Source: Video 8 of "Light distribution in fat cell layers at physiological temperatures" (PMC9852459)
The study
The authors combine computer models of light passing through layers of fat cells with optical coherence tomography of human and pig fat slices and with microscopy of abdominal fat in living, anaesthetised white male rats. They ask how fat tissue transmits and reflects light, and how heating, compression or an optical clearing agent affects this.

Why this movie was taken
It appears to belong to the rat microscopy. The abdominal fat is exposed by laparotomy and imaged in a single greyscale panel with a monochrome CMOS camera through a 10x objective, apparently in reflected light. There is no dye or fluorescent marker; brightness is light returned by the tissue. The paper gives 25 frames per second for such videos. No clock or scale bar is visible. The caption gives only the number, so the light source (white, 517 nm green LED or 632.8 nm laser) and any treatment (hot saline at 50 °C, pressing with a 200 µm fibre tip, or PEG-300) are not known.

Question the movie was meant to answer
How is light distributed over the fat cell layer, and does the picture change during the recording?

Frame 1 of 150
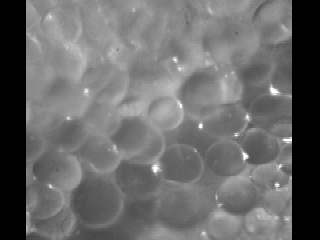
This is white fat in a living rat, packed with adipocytes that each store triglyceride in one large droplet, leaving only a thin shell of cytoplasm with the nucleus pressed to the side. A fine collagen mesh, interstitial fluid and capillaries normally fill the gaps, delivering fatty acids for storage and carrying them away after lipolysis. Liquid lipid absorbs little visible light but refracts more strongly than the watery material around it, so each cell should act as a small ball lens, and light is redirected mainly at cell boundaries. The recording asks how these cells share out the light, and whether that changes as lipid, membranes or interstitial fluid change.

At this moment the adipocytes look intact: most are smooth and round, with fairly uniform, darker interiors and thin brighter rims, as expected of clear droplets in reflected light. Outlines overlap, so several cell layers contribute. Intense glints sit mostly at margins and contacts between cells, probably mirror-like reflection or focusing at curved, wet surfaces. Toward the upper part the cells blur into brighter haze, probably because that tissue lies out of focus or returns more scattered light. A few cells end in straight edges, probably where one cell flattens against or overlaps another, although one frame cannot exclude a recording distortion. No capillary flow can be identified, and one frame cannot reveal any treatment.

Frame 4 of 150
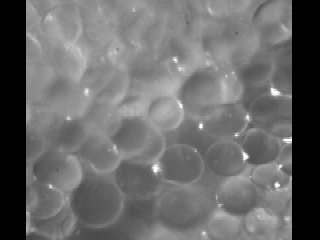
The fat layer is stable over these 0.12 s, and the adipocytes keep their size, round outlines and neighbours. The glints stay on the same margins and contacts, so no swelling, rupture or lipid loss is visible and light still turns mainly at the same curved cell boundaries. The whole sheet slips, mostly sideways, by about 5% of a cell width and then returns almost to where it began. That is passive jostling, possibly from the rat's pulse or from vibration, rather than cells rearranging. Small dark specks, including one over a cell on the left, stay put while the tissue slips, so they probably lie in the optics and are not nuclei.

The straight edges on some cells slip along with the tissue. They do the same over a much longer shift in Supplementary Video 5, which shows this same patch, so they probably belong to the tissue, as flattened contacts or overlaps between cells at different depths.

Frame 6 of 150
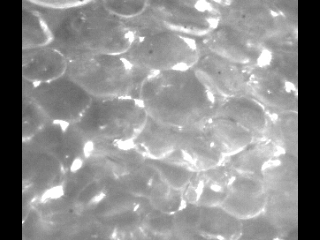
The view jumps to a different patch of fat, so this is not a response of the cells already described. Adipocytes cannot exchange neighbours, shapes and sizes in 0.08 s; no earlier cell can be matched and the picture borders shift too. The patch seen so far also fills Supplementary Video 5 and matches its closing frames, so the cut most likely joins two separate clips and says nothing about a treatment.

Here the adipocytes look more tightly packed, several with flattened, polygonal sides. Full, deformable lipid droplets probably press on one another, squeezing interstitial fluid and collagen into thin seams and corner wedges. The brightest returns are broad and often wedge-shaped, sitting at those corners and along curved margins, while interiors stay darker. That fits light turning at lipid-water boundaries, though illumination angle and exposure may differ. Larger apparent cells could reflect real size or changed scale.

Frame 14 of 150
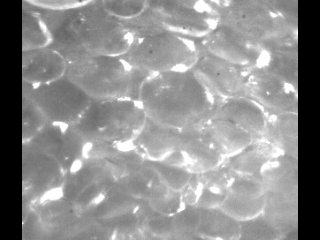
The adipocytes hold their shape and packing over these 0.32 s, so their lipid droplets and the seams between them keep sending light to the same places. The sheet again slips as a whole by a few percent of a cell width, which is passive motion with no sign of swelling, shrinkage or leakage.

The exception lies in the seam between adipocytes left of centre, where one of two neighbouring bright bodies keeps remodelling. It starts as an oval with a small dim patch, turns slanted with a fainter lower end, and finishes curved and notched, while its partner stays nearly constant. Such a local change argues against lighting or whole-tissue motion. Something in the seam is probably moving: blood cells passing through a capillary, or a thin film of fluid changing its curvature. The frames show no direction of travel, so flow is not established.

One dark speck right of centre now moves with the tissue, so not every speck lies in the optics.

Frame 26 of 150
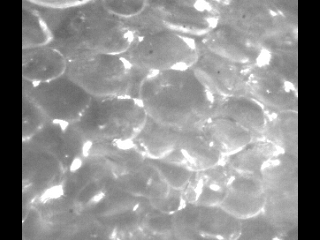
The fat lobule sinks slightly at first, then is carried upward as a sheet over roughly the last 0.3 s, by about 3-4% of a cell width. The rise is uneven, broken by small, quick reversals. Adipocytes keep their neighbours and outlines, so they are being carried. The start of a breath, a gut movement or handling could do this, but one excursion cannot separate them.

As the sheet rises, a small glint beneath the large central adipocyte disappears, several glints toward the right margin change shape, and a curved cell rim lower down becomes clearer. The tissue has probably also tilted or changed depth slightly: mirror-like return from a curved lipid-water boundary depends strongly on angle, so light can be redistributed without any change in lipid.

The seam body that was remodelling now mostly keeps its curved form, beside its steady partner. This weakens the idea of blood cells streaming past and leaves a shifting fluid surface or reflection angle as plausible explanations.

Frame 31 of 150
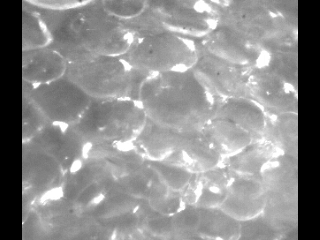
The adipocytes keep their packing and outlines over these 0.2 s, while optical change concentrates in the seams between them. Beside the lower of the paired bright bodies, a forked glint at the seam junction flares within 0.08 s and then eases. It had flared in the same way just before this interval, so this is flicker of a surface already present. The paired bodies hardly change, so lighting or whole-sheet motion explains this poorly. A fluid wedge changing its curvature, or material in a branching capillary, could do it; nothing is seen travelling between the spots, so flow remains unproven.

The sheet settles back downward by about 3% of a cell width, mostly in the last 0.04 s, undoing most of the earlier upward shift. That fits a passive, partly elastic tissue, but not a particular driver. Toward the right, the upper rim of one adipocyte breaks into hazy texture, probably because a slight tilt or focus change alters which lipid-water surfaces return light. No lipid loss or swelling is visible.

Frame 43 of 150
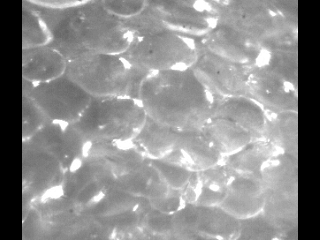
The fat stays structurally stable over these 0.48 s: adipocytes keep their outlines, neighbours and dark interiors, so nothing suggests swelling, lipid release or loss of packing. The sheet first sinks a little further, then climbs, with two brief dips on the way, by about 3-4% of a cell width from its lowest point. It ends 2-3% above where this interval began. Its low point comes about 0.7 s after the previous one, so the tissue looks passively rocked about a resting position, possibly by breathing or handling, but two lows cannot establish a rhythm.

Toward the right, the rim that had broken into hazy texture gathers back into a cleaner arc with a darker gap. Its recovery while the cells stay intact favours a reversible change of tilt or focus over membrane damage. A cluster of glints in the lower seams also thins, exposing finer cell borders, probably because their curved lipid-water surfaces now reflect at different angles.

Left of centre, the paired seam bodies and the forked glint change little, giving no support for blood flowing through that seam.

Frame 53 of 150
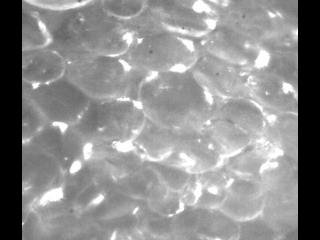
The seam left of centre becomes active again, so its steadiness in the last interval was a pause. The upper of the paired bright bodies goes from curved to notched and slanted, then fills into an oval, and ends with a small dim patch low in it, much like its first appearance after the cut. Its partner hardly changes, although both ride on the same tissue, so whole-sheet motion alone cannot explain this. A return to a similar form at one fixed place favours a fluid or membrane surface flexing in the seam. Intermittent capillary traffic remains possible, but nothing is seen travelling.

Meanwhile the sheet bobs down and back twice by about 2% of a cell width, each bob lasting only 0.12-0.16 s, then drops by about 3% near the end of the interval. The fat is therefore probably moved by two things at once: a slow rocking and a faster ripple. The rim toward the right becomes hazy again as the sheet drops. Haze has now accompanied both downward shifts and cleared with the upward one, strengthening the case that rocking changes tilt or focus. Adipocyte outlines and packing persist, with no sign of lipid loss.

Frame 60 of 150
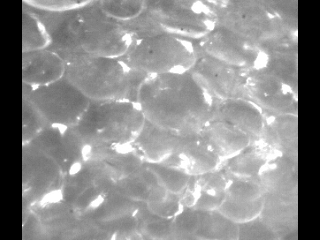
The fat sheet keeps moving in the direction of its last drop, so it has not simply settled. Over these 0.28 s adipocytes and their seams drift together by about 2-3% of a cell width, downward and slightly to the left, while some dark specks stay fixed, which separates tissue motion from the optics. The cells keep their neighbours, outlines and dark interiors, so they are carried passively and their lipid appears intact. The sideways part means the rocking is not purely up and down, but still does not identify breathing, pulse or handling as the driver.

Left of centre, the upper paired seam body keeps its oval form, while the small dim patch low in it sharpens and shifts slightly. The forked glint beside its steady partner brightens modestly, then eases. These small local changes fit a fluid or membrane surface altering its reflection angle; no material is seen travelling, so blood flow remains unproven.

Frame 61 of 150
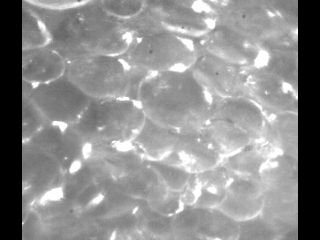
The fat sheet reverses abruptly at its lowest point so far. Within 0.04 s adipocytes and seams move together upward by about 3% of a cell width and slightly right, undoing roughly what took 0.28 s to accumulate, while specks in the optics stay put. The low just passed follows those near frames 18 and 35, giving spacings of about 0.7 and 1 s. If playback is real time, that is about 60-85 per minute. A breathing cycle of about 0.9 s has been recorded in a rat under isoflurane (PMC11979124), so breathing is a plausible driver of this slow rocking, though three lows do not prove a rhythm. The jump itself is too quick to be a whole breath and probably includes a stroke of the faster ripple.

Toward the right, the hazy cluster of glints thins and a darker gap opens, again with upward motion, which supports a reversible tilt or focus change. The dim patch in the upper paired seam body partly fills, and a faint glint in a seam to its right brightens, probably from altered reflection angles. Adipocyte outlines and packing persist.

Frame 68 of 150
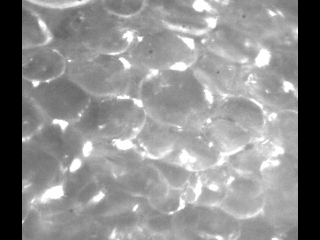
The fat sheet climbs again, so the reversal at frame 61 was not a complete stroke. Adipocytes first sink slightly, then rise in two quick steps about 0.12 s apart, gaining some 3-4% of a cell width from their low and ending slightly to the right, while the fixed optical specks stay put. The two steps probably show the fast ripple riding on a slower upward swing, so a single jump should not be counted as a breath. The lower cells travel about one and a half times as far as the upper ones, so the soft tissue is probably tilting or being slightly compressed as well as carried.

Toward the right, the hazy glint cluster breaks into finer streaks, again with upward motion, as expected if curved lipid-water surfaces change angle or focus. The dim patch in the upper paired seam body fluctuates and mostly fills, while its partner stays steady. Outlines and packing persist, with no sign of lipid loss.

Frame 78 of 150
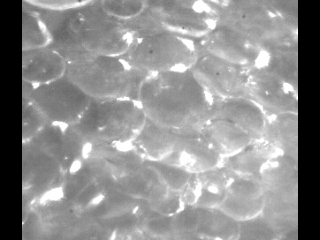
The fat sheet crests and then sinks, so the rocking continues. Adipocytes reach a high point about 0.16 s into the interval, then move downward in steps by about 3% of a cell width while the optical specks stay put. The lower cells again travel somewhat farther, which supports slight stretching or tilting of the soft tissue. High points near frames 26, 47 and now 72 are about 0.8-1 s apart, compatible with breathing but too few and irregular to prove it.

Toward the right the glint cluster turns hazy again. Several upper-right cell outlines sharpen while a rounded rim in the lower centre fades, as expected if tilt or depth changes which lipid-water surfaces reflect.

Left of centre, the upper paired seam body goes gradually from filled to notched, then more curved, beside its steady partner. Repeated cycling through similar forms in place favours a flexing fluid or membrane surface over cell traffic, without excluding it. Lipid-filled interiors and packing persist.

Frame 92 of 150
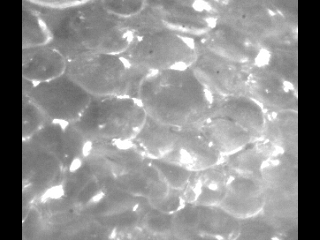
The fat sheet completes another swing, falling to a low and then returning upward, so the tissue is probably still being rocked by something outside the adipocytes. It drops by about 2% of a cell width in the first 0.08 s, then climbs by about 5%, with the largest steps in the last 0.16 s, and ends about 3% above its starting position while the specks in the optics stay put. Two brief dips interrupt the climb, as expected if the faster ripple rides on it. This low follows the previous one by about 0.8 s, which is compatible with breathing, though the spacing of the lows is uneven and leaves the driver unproven.

As the sheet rises, the hazy cluster toward the right separates into finer glints around a clearer dark gap, repeating the earlier pattern. A small looped glint also emerges beneath the large central adipocyte, probably a curved membrane or fluid surface turned to a reflecting angle. A glint vanished there during the rise near frame 26, so direction of motion alone does not set what reflects.

The upper paired seam body only reshapes its notch slightly. Adipocyte outlines and packing persist.

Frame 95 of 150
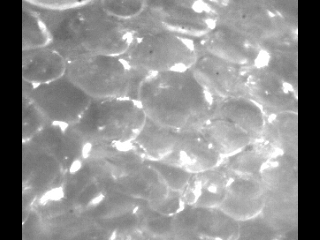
The fat sheet dips again, giving back much of the rise it had just made. Adipocytes hold almost still for 0.08 s, then move down together by about 2-3% of a cell width in the last 0.04 s, while specks in the optics stay put. An equally deep dip, 0.16 s earlier, interrupted the preceding rise and was reversed within 0.04 s. This is therefore probably another stroke of the fast ripple rather than the next slow swing, and it should not be used to time breathing.

With the drop, the looped glint beneath the large central adipocyte collapses to a dot, and the cluster toward the right turns hazier as its dark gap fades. Such quick reversal favours a lipid-water or membrane surface turning through its reflecting angle over lasting change in the cells. A pinpoint glint in a lower central seam dims before the sheet moves, so small surfaces can also shift locally.

The paired seam bodies, cell outlines and packing persist.

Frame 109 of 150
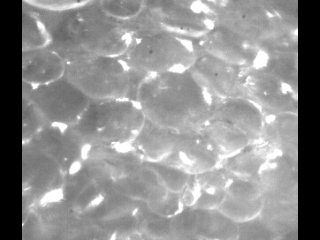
The fat sheet sinks overall while a fast ripple continues on top of it. Over 0.56 s the adipocytes bob down and back several times, and each later low is deeper, ending about 2% of a cell width lower and slightly left while the optical specks stay put. Counting the dip at frame 95, the quick lows come about 0.14 s apart, or roughly 430 per minute if playback is real time. Rat heart rates averaged about 209-404 per minute at surgical depth under three anaesthetic regimes (PMC4363998), so a fast pulse superimposed on breathing is one guess, though at the upper edge of that range; vibration also remains possible.

With the final drop, a broad glint in a lower central seam contracts into a compact slanted body, and rims of overlapping lower adipocytes sharpen. Downward motion therefore does not always bring haze, so each lipid-water surface probably responds to its own angle and depth.

The upper paired seam body fills, then becomes notched again beside its steady partner. Outlines and packing persist, with no sign of lipid loss.

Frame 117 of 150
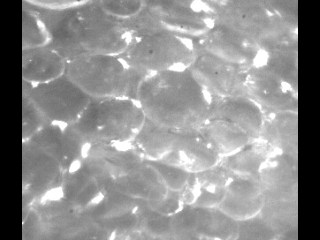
The fat sheet passes its lowest point and recoils upward, ending its descent. Adipocytes sink further for the first 0.16 s, then rise in two quick steps 0.12 s apart, by about 4% of a cell width from the low, ending about 2-3% above where the interval began while optical specks stay put. The lower cells again travel slightly farther than the upper ones, as expected if the soft tissue tilts or compresses slightly. This low follows the one near frame 80 by about 1.3 s, longer than the 0.7-1 s spacings before it, so breathing stays plausible but the driver is unproven.

With the rise, the compact glint in the lower central seam spreads again and a broad glint near the right margin shrinks. An adipocyte in the upper left shows a clearer rim. Brightening in some places and dimming in others fits lipid-water surfaces turning individually through reflecting angle or focus.

The paired seam bodies change little, and cell outlines and packing persist, with no sign of lipid loss.

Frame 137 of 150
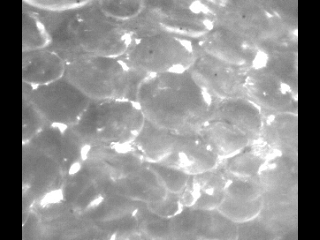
The fat sheet crests, then sinks again, still behaving as soft tissue moved from outside. The adipocytes rise slightly over the first 0.2-0.4 s while bobbing with the fast ripple, begin to ease back, and make most of the drop in the last 0.2 s. They end about 3% of a cell width lower and slightly left, while the optical specks stay put. This crest follows the one near frame 94 by about 1.2 s, longer than earlier crest spacings, so breathing remains possible but the slow rhythm is uneven.

With the drop, the clearer rim of the upper-left adipocyte fades and the right-hand cluster turns hazy again, as before when tilt or focus changed. Before it, the upper paired seam body fills, then becomes notched, and a pinpoint glint in a lower central seam comes and goes. Their partner and neighbours stay steady, which favours small fluid or membrane surfaces flexing locally. Cell outlines and packing persist, with no sign of lipid loss.

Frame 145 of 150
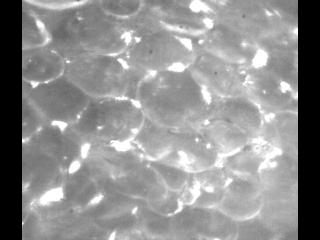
The fat sheet reaches its lowest point since the cut and then recoils upward, so the last drop was another reversible swing. The adipocytes sink for 0.12 s more, rebound by about 2% of a cell width, dip again, and then rise together in the last 0.04 s by nearly 3%, while the optical specks stay put. The lower cells again travel slightly farther than the upper ones, consistent with slight tilting or compression of soft tissue. This low follows the one near frame 113 by about 1.1 s. Six lows now average about 1 s apart, which modestly favours breathing as the slow driver, though single gaps range from 0.7 to 1.3 s.

With the rise, the right-hand cluster resolves into finer, ring-like glints. The pinpoint glint at the edge of a lower central adipocyte lights again, while a nearby rim thins and breaks up, as expected if individual lipid-water surfaces turn through reflecting angle or focus. The paired seam bodies change little. Outlines, packing and dark interiors persist: light is redistributed between surfaces without visible lipid loss.

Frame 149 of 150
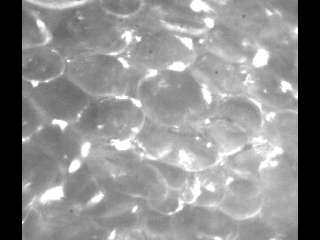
The fat sheet rises a second time, so the recoil at frame 145 was only part of the upward swing. The adipocytes dip slightly over 0.08 s, then within the next 0.08 s they move up and slightly right by about 2-3% of a cell width, while the fixed optical specks stay put. The height is now back where it was just after the cut, but the sheet has crept sideways to the left by about 5% of a cell width over these 5.7 s. The tissue or its support is therefore slowly slipping beneath the reversible rocking.

The pinpoint glint on a lower central adipocyte vanishes before the rise, and that cell's thinned rim becomes continuous again. A small glint brightens beneath the large central adipocyte, and the upper rim of the cell to its right becomes a clearer arc. Membrane or lipid-water surfaces probably turned or shifted focus, since the paired seam bodies stay steady.

Since the cut, light has flickered locally between surfaces, while the overall pattern, cell packing and lipid-filled interiors have persisted. One change has lasted: the forked glint beside the lower seam body has faded, unevenly, to under half its early contrast. A small surface or fluid film there has probably turned away or moved out of focus.

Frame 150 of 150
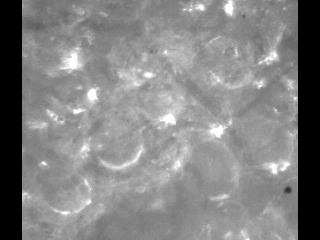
The view cuts to another patch of fat, so this is not the previous adipocytes changing. No cell or seam can be matched, and packed cells could not be replaced in 0.04 s. At least two dark specks keep their places across the cut, which suggests the same optics and confirms that those specks are not tissue. The same patch opens Supplementary Video 9, so this single frame most likely belongs to that clip and not to this recording.

Here the adipocytes look rounder and less distinctly packed. Several show only part of their rim, often the lower arc, while hazy and streaky material lies between them. That material is probably collagen, membrane or interstitial fluid, either more abundant here or brought into focus, and it would scatter light diffusely instead of returning it from clean lipid-water boundaries. Compact, ragged glints remain between cells.

Defocus, a deeper plane, or heating, pressing or clearing could also produce this, and one frame cannot separate them or show lipid loss. The stability described earlier therefore applies only to the second recording, frames 6 to 149.

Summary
White adipocytes each hold a large triglyceride droplet that absorbs little visible light but refracts more strongly than the watery seams around it. Light is therefore probably redirected mainly where lipid, membrane and fluid meet. The movie joins three patches of rat fat. The first (0 to 0.16 s) matches the closing frames of Supplementary Video 5 and shows mostly rounded adipocytes with darker interiors and small marginal glints. The second (0.20-5.92 s) is the real subject: more tightly packed, partly polygonal adipocytes return most light from seams and corner wedges. They keep their outlines and neighbours while the sheet rocks vertically by up to about 6-7% of a cell width. A slow swing has lows near 0.7, 1.4, 2.4, 3.2, 4.5 and 5.6 s, about 1 s apart on average. A ripple of roughly seven strokes per second rides on it, and the sheet creeps sideways by about 5% of a cell width. Individual glints appear, fade or reshape, some with the rocking and some without it. No swelling, rupture or lipid loss is visible. The third patch (5.96 s, one frame) shows partial cell rims among hazy, streaky material and matches the opening of Supplementary Video 9.

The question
The movie answers this partly. Returned light is uneven: adipocyte interiors are mostly darker, while margins, seams and corners are brightest (frames 1, 31, 68 and 109). Within the second patch, frames 6-149, the overall pattern and mean brightness persist, but local glints change as the tissue moves. The hazy cluster toward the right returns more light whenever the sheet is low. Some seam surfaces change independently of height (frames 14, 53 and 123), and one forked glint fades to under half its early contrast by the end. The large differences at the two cuts, before frame 6 and at frame 150, are joins between clips, so they cannot be read as responses to heat, pressure or clearing. Saturated glints and unknown illumination prevent measurement, and reflected light does not show how much light passes through the layer.

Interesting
1. One seam body cycles among oval, notched and curved forms beside a steady partner, mainly in three episodes (near frames 6-14, 47-62 and 121-126) that do not follow the sheet's height. A flexing fluid or membrane surface is my preferred guess, with moderate-to-low confidence; intermittent capillary traffic remains possible. A fluorescent plasma tracer with faster imaging could test this, as could recording after circulation stops.

2. The fat sheet moves at two rates, and lower cells travel roughly a third farther than upper ones, suggesting tilt or strain. The slow swing of about one per second suits breathing in an anaesthetised rat (a cycle of about 0.9 s in PMC11979124) and also appears in Supplementary Video 9. The ripple, about 430 per minute if playback is real time, lies slightly above the mean heart rates of 209-404 per minute reported at surgical depth under three anaesthetic regimes (PMC4363998), and I found no such ripple in Video 9, so pulse and vibration both remain open. About every sixth frame is a repeat, which makes the true time base uncertain. Synchronised ventilation and ECG recordings, with brief breath holds, would separate the drivers.

3. In frame 150, a small ring lies within the outline of a larger rounded cell, and it stays there through the roughly 6 s of Supplementary Video 9, so it is not a fleeting glint. It could be a secondary lipid droplet, an overlying small cell or an optical image formed by the large droplet. My confidence is low. Focus stacks with lipid, membrane and nuclear dyes would distinguish these.

